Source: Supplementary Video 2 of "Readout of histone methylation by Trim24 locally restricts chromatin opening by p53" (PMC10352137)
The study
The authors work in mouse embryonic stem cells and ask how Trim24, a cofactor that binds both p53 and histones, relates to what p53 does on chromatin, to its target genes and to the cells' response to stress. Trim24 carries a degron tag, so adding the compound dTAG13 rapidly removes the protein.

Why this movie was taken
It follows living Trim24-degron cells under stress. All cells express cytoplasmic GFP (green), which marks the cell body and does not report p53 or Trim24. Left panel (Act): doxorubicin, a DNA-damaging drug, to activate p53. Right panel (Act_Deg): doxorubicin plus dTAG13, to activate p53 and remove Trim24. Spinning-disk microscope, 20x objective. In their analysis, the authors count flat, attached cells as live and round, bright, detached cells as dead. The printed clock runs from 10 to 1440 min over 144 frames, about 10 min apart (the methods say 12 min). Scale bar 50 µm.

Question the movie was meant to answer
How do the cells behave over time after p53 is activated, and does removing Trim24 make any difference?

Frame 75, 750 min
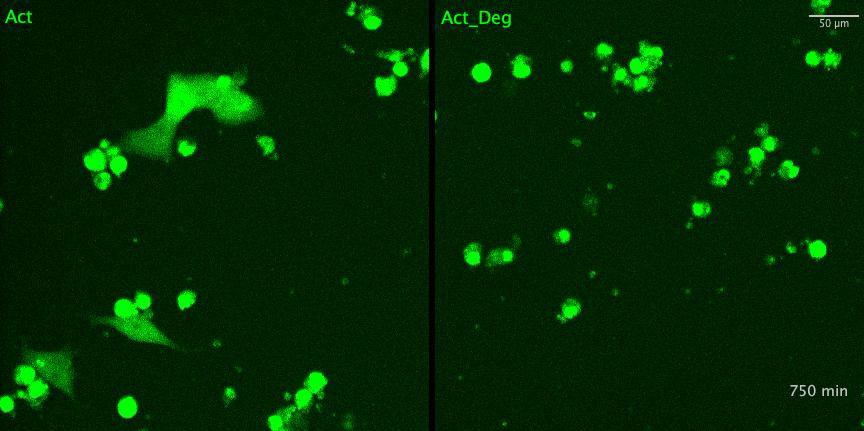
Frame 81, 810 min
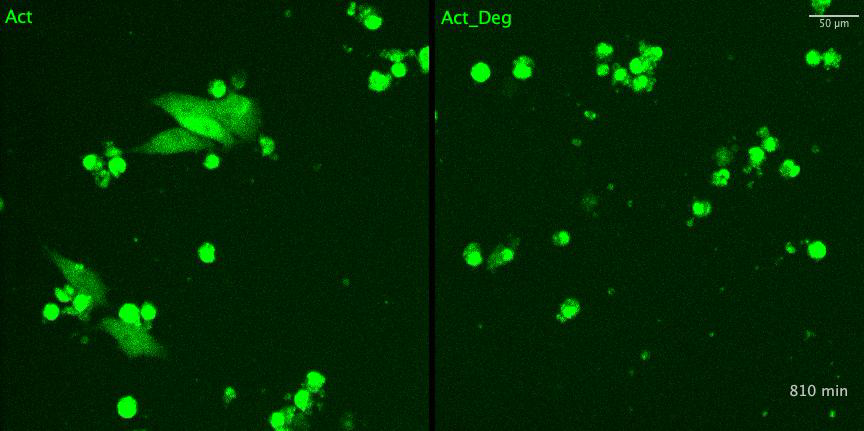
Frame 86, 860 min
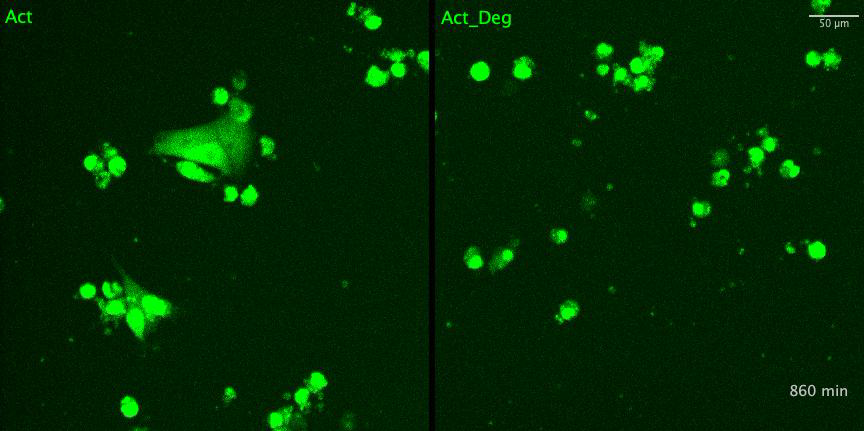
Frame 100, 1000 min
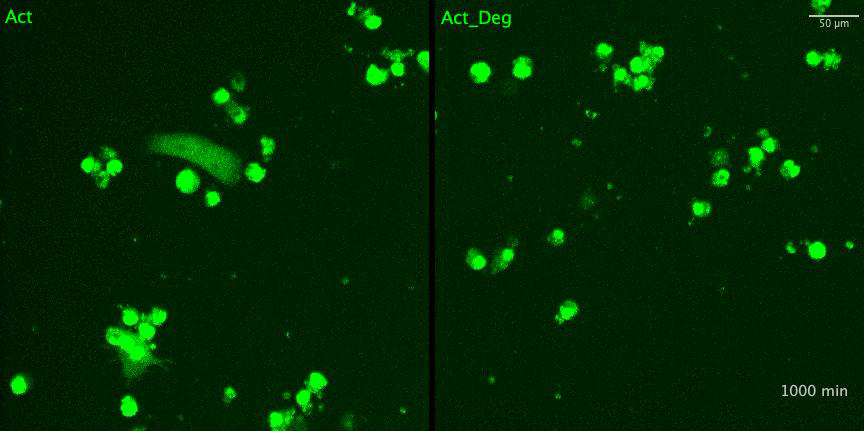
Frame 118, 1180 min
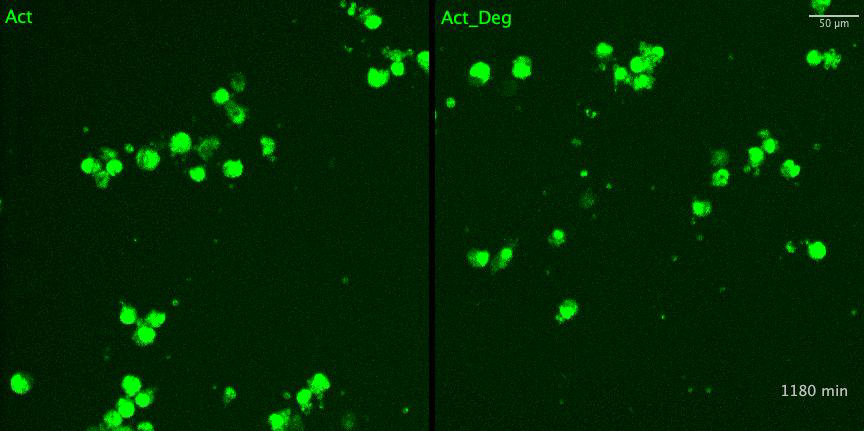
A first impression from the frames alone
Late survivors let go by smooth rounding, possibly failed entry into mitosis. Seen: after about 860 min several cells shorten into smooth, bright balls with little blebbing or debris, unlike the early deaths that break into many blebs within 10-20 min. One arc cell stays a smooth ball for about 100 min and then loses most of its GFP in one step at 1140-1150 min. None visibly divides. Established: cells held at a damage checkpoint can later enter mitosis with damaged DNA, round up and die there; adhesion loss also causes smooth rounding. Inference: the late Act deaths may be mechanistically different from the early ones, such as death after prolonged mitotic arrest. GFP shows no chromosomes, so this is one option among several.

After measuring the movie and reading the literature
Late doxorubicin deaths: smooth rounding, then collapse
Three of five late-dying stem cells examined under doxorubicin rounded into balls with little debris, and one later lost most of its green signal at once, but the paper already prints that very cell as its example of death, and nothing shows the cells were trying to divide.

The test that would decide this, a chromosome marker with a caspase reporter, cannot be run on this movie. What follows separates what is seen from what is inferred.

Most cells killed by doxorubicin here break into blebs as they let go. The first reader noticed that the last survivors in the Act panel instead became smooth balls, and suggested failed mitosis.

The smooth balls are real in three of five late deaths examined. The lower oval (L1) is a ball by 910-920 min, the brighter middle cell (L2) by 950 min and the right arc cell (L3) at 1050 min, each with little new debris. L2 leaves view 20 min later, so its end is unknown. L3 stays a ball for about 100 min, then loses at least 69% of its GFP in one 10 min step. The last arc cell does not fit: it collapses into two lobes with fragments.

The contrast with early deaths is weak. Two of fifteen early or middle deaths add as few fragments as L1-L3 (p = 0.07), and the count depends on how crowded the place already was; against crowded early deaths there is no difference (p = 0.66). Early cells also pass through long smooth-ball stages, some after blebbing. Of ten step shrinkages flagged by tracking, about six hold up by eye: L1 and five earlier balls, two of them in Act_Deg. Those steps are partial. L3's near-total loss is the only one of its size I measured, which counts against treating all of them as one event.

Failed mitosis has no positive support. In the untreated movie, three of three followed mitoses stay round for about 20 min and then split, so the late balls are not normal mitoses. But an early dying cell that had blebbed made a ball of similar size lasting 170 min, so size and duration do not point to mitosis. L3's dark spot could be chromatin, nucleus or vacuole. I leave about 10%.

The paper covers the main event. Supplementary Fig 14b prints this same cell at 1040-1150 min, arrowed, as the example of cells that round up, detach and burst open to lose GFP; Fig 14c pairs GFP loss with propidium iodide gain. I found no comparison of early and late modes there.

Delayed membrane failure of uncleared apoptotic cells is established as secondary necrosis, and mitotic death after DNA damage is described where chromosomes or cell-cycle stage are marked. My inference is ordinary death with variable blebbing, about 70% likely, for these cells in this field only.

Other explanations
1. Mitotic entry with damaged DNA and death in mitosis: about 10%. For: smooth rounding, no division, 100-120 min as a ball against about 20 min in 3 of 3 control mitoses; L3 has an off-centre dark spot at 108-113 that could be excluded chromatin, a nucleus or a vacuole. Sizes (L1 about 395, L3 about 385-450 px; controls 431 and 552-624 px, different thresholds and movie) do not decide. Against: an early ball formed after overt blebbing is of similar size (about 400 px) and lasts 170 min, so size and duration do not identify mitosis; no plate-like dark band seen. The one round bright cell in Supp Fig 14c has a compact Hoechst body without a plate I can make out (low resolution, different cell). Untested: chromatin.
2. Loss of adhesion as neighbours die: about 10%. For: L2 leaves the field after 20 min as a ball; contacts were being lost. Against: lone flat cells remain attached elsewhere. Untested.
3. Primary lytic death (necroptosis or pyroptosis-like): about 8%. For: smooth L3 ball, then near-total GFP loss in one step, not matched by the other flagged steps. Against: the ball lasts about 100 min first. Untested: caspase or RIPK inhibition.
4. Artefact or identity swap for the L3 step: below 3%.

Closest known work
Nearest: PMC10352137 (source, opened). Same cell and same GFP loss in Supp Fig 14b. Left as new: only a possible lower fragment count in 3 of 5 late deaths, p = 0.07 and confounded by crowding.
PMC11735404 (opened, passages): live imaging of irradiated human cells with FUCCI/H2B, separating mitotic from interphase death; mitotic death 24-48 h after irradiation in p53-compromised HeLa. Differs: human, radiation, chromosome markers; here p53 is active, death is earlier, no DNA marker.
PMC8998610 (opened; keyword search found no passage, so abstract only): doxorubicin-induced mitotic catastrophe, with necroptosis when caspases are blocked.
PMC10657445 (opened, passages): uncleared apoptotic cells lose membrane integrity by secondary necrosis; NINJ1 promotes release of large molecules in MEFs.
PMC8720079 (not opened, abstract): GSDME accelerates permeabilisation in secondary necrosis.
PMC2704172 (opened, passages): p53 activation in ES cells after DNA damage; no such death imaging in the passages read.

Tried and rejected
Fragment counting as proof of a late mode: rejected (p = 0.07 to 0.66 depending on the comparison; correlation -0.63 with starting count). Ball size and duration as tests for mitosis: rejected. Tracker step flags at face value: 4 of 10 dropped after viewing. L3/L4 identity swap: disfavoured. GFP conservation through rounding: unusable because of saturation and optical sectioning. L2 at frame 97: not found elsewhere in the panel. Searches for mitotic death in doxorubicin-treated mouse ES cells: no direct match in titles and abstracts.

